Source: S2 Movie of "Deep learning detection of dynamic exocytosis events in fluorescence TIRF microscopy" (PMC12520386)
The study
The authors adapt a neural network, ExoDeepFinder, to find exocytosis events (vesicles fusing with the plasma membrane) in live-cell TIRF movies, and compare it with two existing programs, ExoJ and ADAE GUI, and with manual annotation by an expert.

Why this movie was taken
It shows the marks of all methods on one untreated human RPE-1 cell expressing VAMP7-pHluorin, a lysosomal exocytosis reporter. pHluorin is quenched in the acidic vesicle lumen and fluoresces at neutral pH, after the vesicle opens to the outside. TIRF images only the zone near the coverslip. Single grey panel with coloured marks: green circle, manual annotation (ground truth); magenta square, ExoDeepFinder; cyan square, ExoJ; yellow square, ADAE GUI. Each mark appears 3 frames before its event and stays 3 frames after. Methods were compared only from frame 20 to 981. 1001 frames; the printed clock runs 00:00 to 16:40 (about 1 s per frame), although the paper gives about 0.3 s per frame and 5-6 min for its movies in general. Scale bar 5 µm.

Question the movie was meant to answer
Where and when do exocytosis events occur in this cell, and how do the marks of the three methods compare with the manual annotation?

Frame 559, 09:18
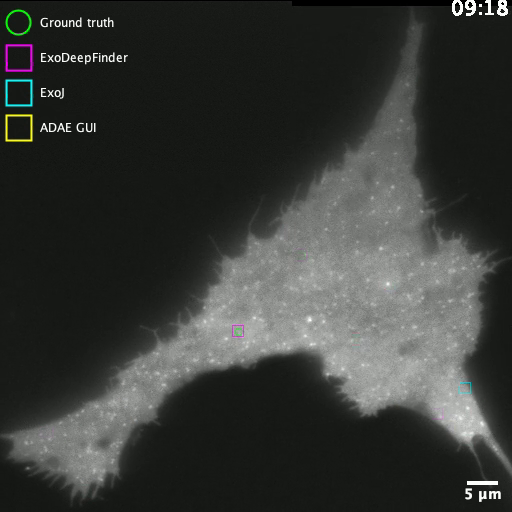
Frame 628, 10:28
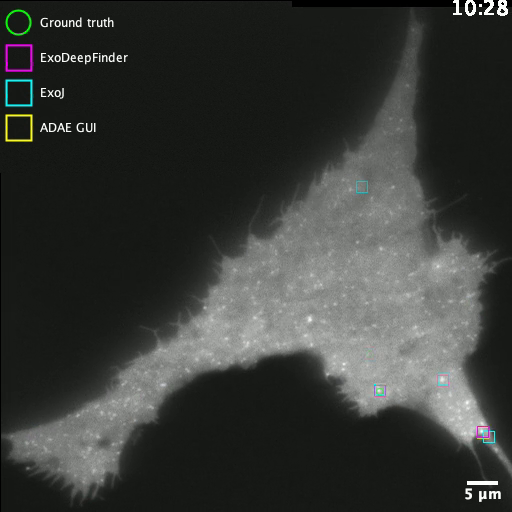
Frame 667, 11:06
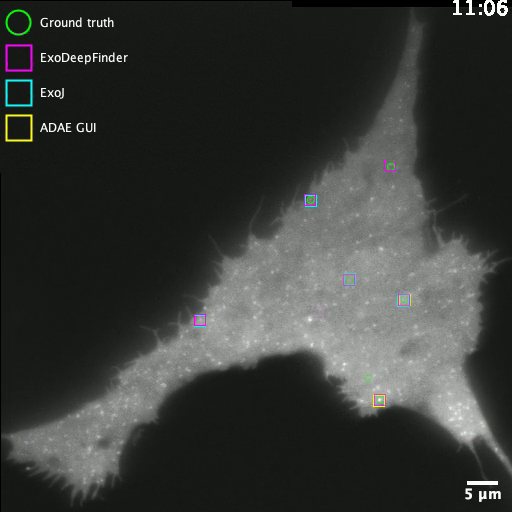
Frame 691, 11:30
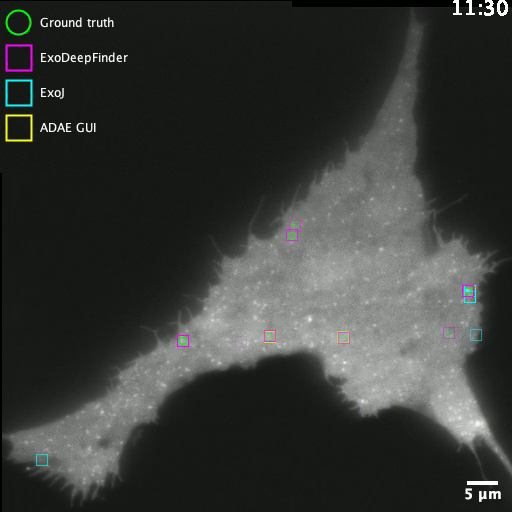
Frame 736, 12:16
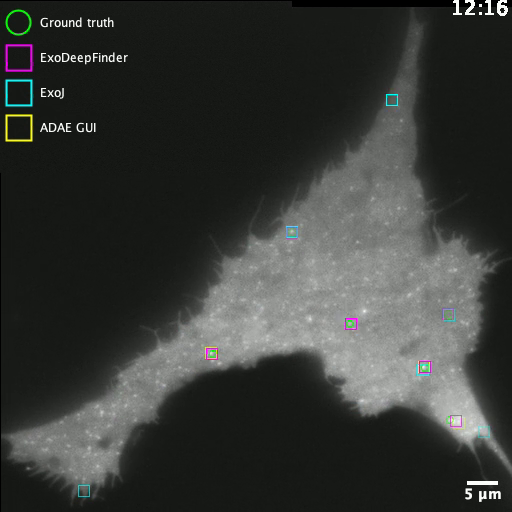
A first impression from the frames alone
Some fusions hold VAMP7 for tens of frames, and two do so at addresses used at other times. Seen: most flashes fade within a few frames, but these four stay compact well after their marks have gone. The left site of 16:26 shows no halo to the movie's end while its partner, opened together, spreads. New here: the slow 09:12 point lies within about 0.5 µm of a 06:32 fusion, and the slow 13:16 point lies on the 10:00 ExoDeepFinder mark. Inference: pore opening or cargo retention may depend partly on the site (for example an actin or SNARE assembly) and not only on the vesicle. Resealing before reacidification, or capture by endocytic coats, would look alike. Two coincidences cannot establish a link.

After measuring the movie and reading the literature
Some fused vesicles keep their cargo for seconds
In one human cell, 26 of 363 brighter lysosome-type fusions leave a bright point for about 7 seconds or more while most fade in about 2 seconds, and the film gives no clear sign that the place of fusion sets which kind occurs.

When a VAMP7-pHluorin vesicle opens, its reporter lights up and normally diffuses away. The reader noticed four fusions that stay as compact points, two at places used before, and asked whether the place helps to decide. The mechanism could not be tested here: that needs acid pulses, a lumen marker or coat images.

The slow points are real, 4 of 4. The 09:12, 12:08 and 13:16 events take 20-34 frames to fall to 30% of peak; 268 of 363 bright events take at most 4. They stay compact while bright, then the fits broaden as they fade. The left 16:26 event is still bright when the film ends. Drift is negligible, and mark-free S1, the same cell, repeats the frame-29 slow event. S1 puts a frame at about 0.46 s, so the three last about 9-16 s to the 30% level.

Two details change the description. Three of the four also spread: a halo grows around A, B and C while a core stays. The right 16:26 partner does the same. And the four are not a special set: 26 of 363 bright annotated events last at least 16 frames, in a tail without a clear gap, though most of these 26 were not checked by eye.

The address coincidences are real: 0.38 µm for 09:12 against 06:32, and a true brief flash under the 10:00 mark. But both earlier events were fast, and a jittered position already has a 24% chance of a neighbour within 0.5 µm; real events have 39%. Among 84 same-address pairs decay times are uncorrelated (r = -0.12) and none is slow-slow. A correlation of 0.3 would probably have been seen; 0.2 could be missed.

Some measurements lean the other way. Slow events have nominally more neighbours (13/26 against 137/337, p = 0.41; at 0.8 µm and high brightness 18/23 against 139/227, p = 0.12), and slow rises in S3 before bafilomycin and in S4 had same-address partners more often than other rises. Repeated detection of persistent spots could cause the latter, but a weak site effect remains open.

The simplest reading for this cell is that retention varies mainly between single fusions. Lysosomal cargo kept in puncta after fusion (PMC439782) and persistent receptor exocytosis with resealing (PMC4217495) are already in print. The source paper averages lifetimes over a cell and, in the parts read, does not separate such events. What is left as new is a negative address test in one compressed film; the deposited raw data would allow it across 120 movies.

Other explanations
1. Site-dependent pore opening or retention (the reader's idea). For: A and C lie on used addresses; annotated events share addresses above jittered positions (39% against 24 ± 2%); slow events are nominally, not significantly, richer in neighbours; S3 and S4 lean the same way. Against: 0 of 84 pairs slow-slow, r = -0.12, and both named earlier events were fast. A weak effect is not excluded. About 20%.

2. Resealing then reacidification (kiss-and-run), a mechanism under either reading. For: stationary diffraction-limited core, partial halo, smooth later loss. Against: cannot be told here from an open pit. Untested; about 45% as mechanism.

3. Surface retention or capture by an endocytic coat, then uptake. For: many stable surface puncta; broadening as A-C fade. Against: the core is there from the first frames, without delayed regrowth. Untested; about 35% as mechanism.

4. Artefact: drift, overlay, bleaching, compression. Against: drift at most 0.15 px, points outlive their marks, and mark-free S1 reproduces one early slow event (1 event only). Under 3%.

5. A docked or moving spot taken for a fusion. Against, for A-D: sudden onset, halo at A-C, fixed while bright. About 5% for these four; higher for the other 22 slow events, which may include neighbours or spots.

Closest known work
Nearest: PMC439782 (opened in passages; Syt VII, lysosomal exocytosis in mouse fibroblasts). After fusion CD63-GFP either stays in puncta at the site or diffuses, and most wild-type lysosomes release partially. Same: lysosomal membrane cargo retained at the site, variable between events. Different: calcium-evoked, CD63, and no address-decay test in the passages read.

PMC4217495 (opened in passages; TfR-SEP and other receptors in neurons): rapid and persistent modes, persistent about 9.8% of events; 12-19% of persistent events are followed by a second at the same place; bafilomycin and dual colour indicate resealing and reopening. Same: similar share, partial release, then a compact point. Different: neurons, recycling endosomes, and repeats after a persistent event; here the brief events named came before the slow ones (A by about 160 frames; C by about 10 to 195).

PMC8440521 (not opened; abstract opening only): exocyst tethering sets kiss-and-run or full fusion.

No paper testing address against VAMP7 decay time appeared in seven searches. Left as new: only that test, negative, in one cell.

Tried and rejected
First extraction assigned 13:16 to (351, 275); panels showed the slow point is its neighbour at (362, 275), and (351, 275) was fast. A fixed 3x3 core against annulus gave false slow events from neighbours (for example frame 693) and was replaced by a local-maximum trace. Slow events are brighter at peak (51 against 40, p = 0.0015), biological or a detection effect. Unmarked detection in other movies cannot separate fusion from moving or persistent spots, so its address bias towards slow rises is reported but not used as proof either way. ExoDeepFinder marks near slow and fast events: 39% and 36%, no difference.

